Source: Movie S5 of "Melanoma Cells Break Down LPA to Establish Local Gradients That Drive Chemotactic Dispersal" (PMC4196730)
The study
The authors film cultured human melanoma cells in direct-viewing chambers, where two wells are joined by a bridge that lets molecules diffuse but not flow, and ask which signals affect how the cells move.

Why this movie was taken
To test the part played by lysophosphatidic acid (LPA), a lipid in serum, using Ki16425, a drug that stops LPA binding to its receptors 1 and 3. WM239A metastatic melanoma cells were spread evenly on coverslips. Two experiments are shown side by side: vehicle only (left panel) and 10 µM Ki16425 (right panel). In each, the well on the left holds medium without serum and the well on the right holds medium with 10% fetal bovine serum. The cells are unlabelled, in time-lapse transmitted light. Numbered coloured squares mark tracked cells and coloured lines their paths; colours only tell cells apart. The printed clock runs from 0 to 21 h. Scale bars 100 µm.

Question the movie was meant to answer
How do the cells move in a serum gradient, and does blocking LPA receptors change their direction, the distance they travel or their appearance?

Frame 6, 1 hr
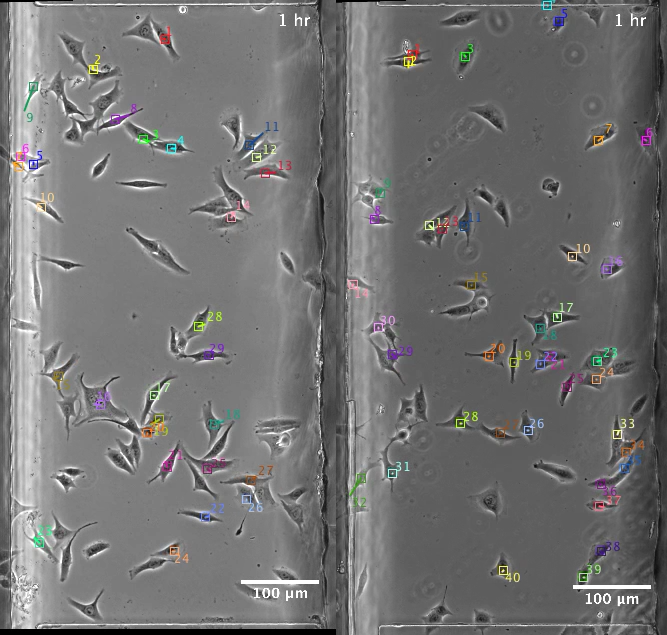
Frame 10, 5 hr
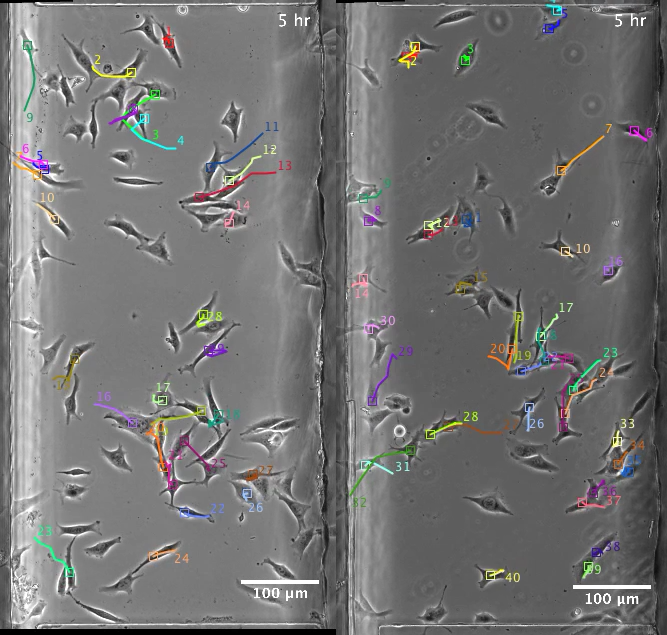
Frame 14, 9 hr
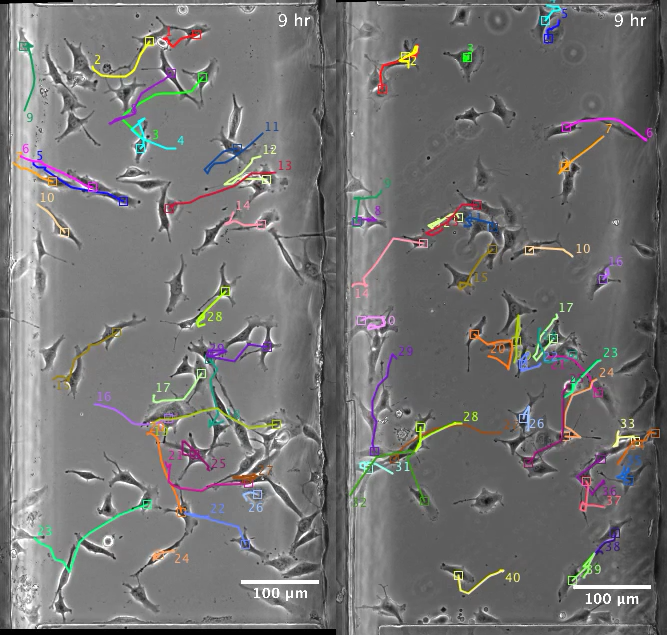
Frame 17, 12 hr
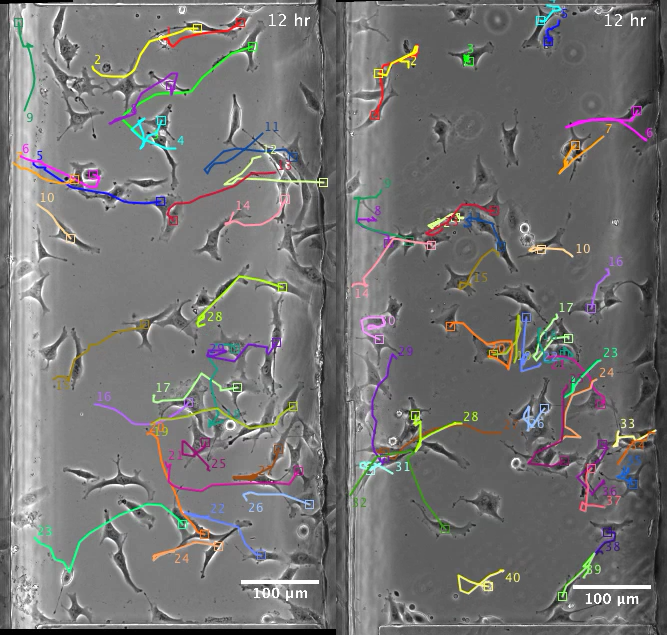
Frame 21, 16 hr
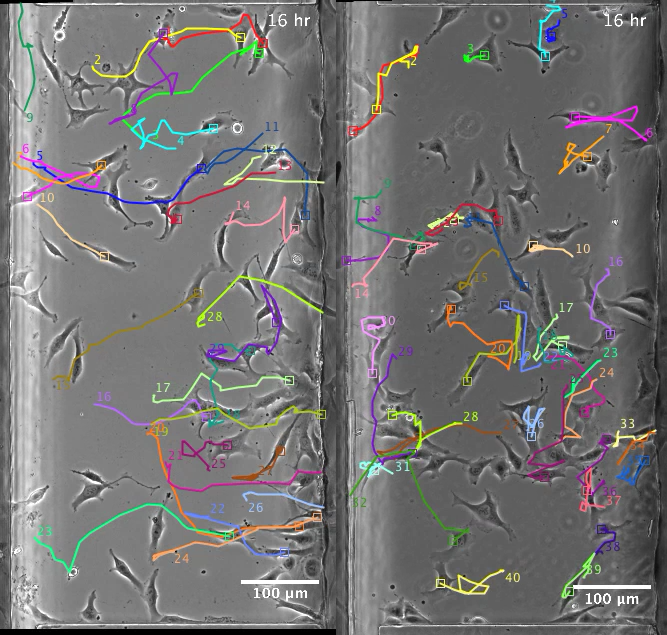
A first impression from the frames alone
Late hook-shaped turns: established fronts reverse toward serum hours after the gradient should have formed. Seen: several serum-side cells travel away from serum and then turn back, 11 and 12 between 5 and 9 h and 13 only around 12 h. Established: small albumin-bound molecules should cross this bridge much sooner. Inference: the staggered turns could mark when local LPA falls low enough to give each cell a readable difference, so turn times might follow local cell density or distance from serum. Receptor adaptation or slow induction of a breakdown enzyme would instead give turns tied to elapsed time.

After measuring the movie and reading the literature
Serum-side melanoma cells turn toward serum late
In one filmed serum gradient, 6 of 10 tracked melanoma cells starting on the low-serum side set off toward serum within three hours but only 1 of 11 on the high-serum side did, most of these setting off at about 4-9 hours; later work from the same laboratory explains such delays by cells first having to break down saturating amounts of the lipid LPA, which this movie cannot show.

Melanoma cells spread across a bridge between serum-free and serum medium should move toward serum once the gradient has formed. The first reader noticed four serum-side cells that first went the wrong way and turned hours later, and proposed that each turn marks when local LPA becomes readable, with turn time following local density or distance from serum.

Several checks went against this. Only 2 of the 4 cells hook: cells 11 and 12 retreat 74 and 46 µm, turn at 6-7 h and advance over 120 µm, whereas cell 13 stalls and cell 26 hardly retreats. In the whole panel 10 of 29 tracks hook, but pairing early and late path halves from different cells at random gives 10.7. A hook is therefore what early wandering followed by late chemotaxis draws. Onset did not follow local density by any of three measures. Hooks also occur with Ki16425, at 2/36 against 7/29 (p=0.066).

What remains is the late onset. Vehicle cells show no net movement for 5 h, then +38 µm during 5-9 h; the blocked cells show none. Position matters in part: sustained advance begins by 3 h in 6/10 low-side but 1/11 high-side cells (p=0.024), and all 10 low-side cells gain ground by 5 h against 7/14 with Ki16425 (p=0.019). The retreat of high-side cells is not LPA-specific, 9/11 against 11/16 (p=0.66). Over all cells the relation of onset to position is weak (rho=0.31, p=0.11), stronger only in a post hoc subset.

Receptor saturation near serum, relieved with time, would give this order, but so would a clock with a modest position effect. Neither LPA nor receptor state is visible, so the cause is untested. Late arrival of LPA fits poorly, since cells farthest from serum respond first and dye gradients were imaged from 1 h.

The source paper draws these tracks in Figure 2D and analyses 6-12 h without showing onset. The same laboratory later showed, in this cell line and chamber, that high LPA delays chemotaxis and modelled source-side saturation (PMC5665449); LPP3 knockdown, though, left the response to a serum gradient unchanged. The kind of finding is known. What is left is an unreplicated single-field order by position. The useful next step is onset against position in replicate serum gradients, with LPA dose varied.

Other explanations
(1) Undirected early movement with onset set by elapsed time (receptor adaptation, recovery from starvation, enzyme induction): about 35%. For: turns fall within 2-7 h, hook number equals the re-pairing null, no density link; chamber authors mention a refractory window. Against: 6/10 low-side v 1/11 high-side cells start by 3 h. Untested: a time-shifted or pre-adapted start.
(2) Slow arrival of albumin-bound LPA: about 5%. Against: cells farthest from serum respond first; the chamber's fluorescein gradients were imaged from 1 h. Albumin is slower than fluorescein, so not fully excluded.
(3) Active LPA-dependent retreat near serum: about 5%. High-side retreat 9/11 vehicle v 11/16 Ki, p=0.66; mean -26 v -11 µm, p=0.29, and -9.5 µm without cells 11-13.
(4) Tracking, wall or selection effect on the position order: about 5%. Selection required continuous tracks and movement over one cell length; Ki is a partial control. Hooks also occur with Ki: 2/36 v 7/29 with the same sparse sampling, p=0.066.

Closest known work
Nearest: PMC5665449 (passages opened). Same cell line and type of chamber, imposed LPA gradients: 100 nM acts at once, 10 µM gives negligible initial chemotaxis that rises over 24 h, explained by saturation then degradation; in its simulation at 1 µM front cells are saturated and few respond at first. Against depletion by LPP3 as timer here: LPP3 knockdown did not affect response to an imposed serum gradient. Left as new: per-cell onset against start position in a serum gradient, one field.
PMC4794234 (passages opened): saturation delays a migrating wave; velocities in an Insall chamber to cAMP and Sp-cAMPS in Dictyostelium, with models with and without degradation.
PMC7066204 (passages opened): modelled delay grows with attractant amount.
PMC3001854 (passages opened): dye gradients imaged 1-24 h; refractory window mentioned.

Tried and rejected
Hooks as a special behaviour: rejected, 10 seen v 10.7 from re-paired paths. Cell 26 as a hook, and staggering out to 12 h (cell 13 never returns): rejected. Local density: no link by three measures. Active retreat from LPA: 9/11 v 11/16, not supported. S3 and S4 as repeats: unsuitable geometry. First tracking scripts failed (timeout, wrong scale) and later ones confused similar colours, so vehicle tracks were corrected by hand.

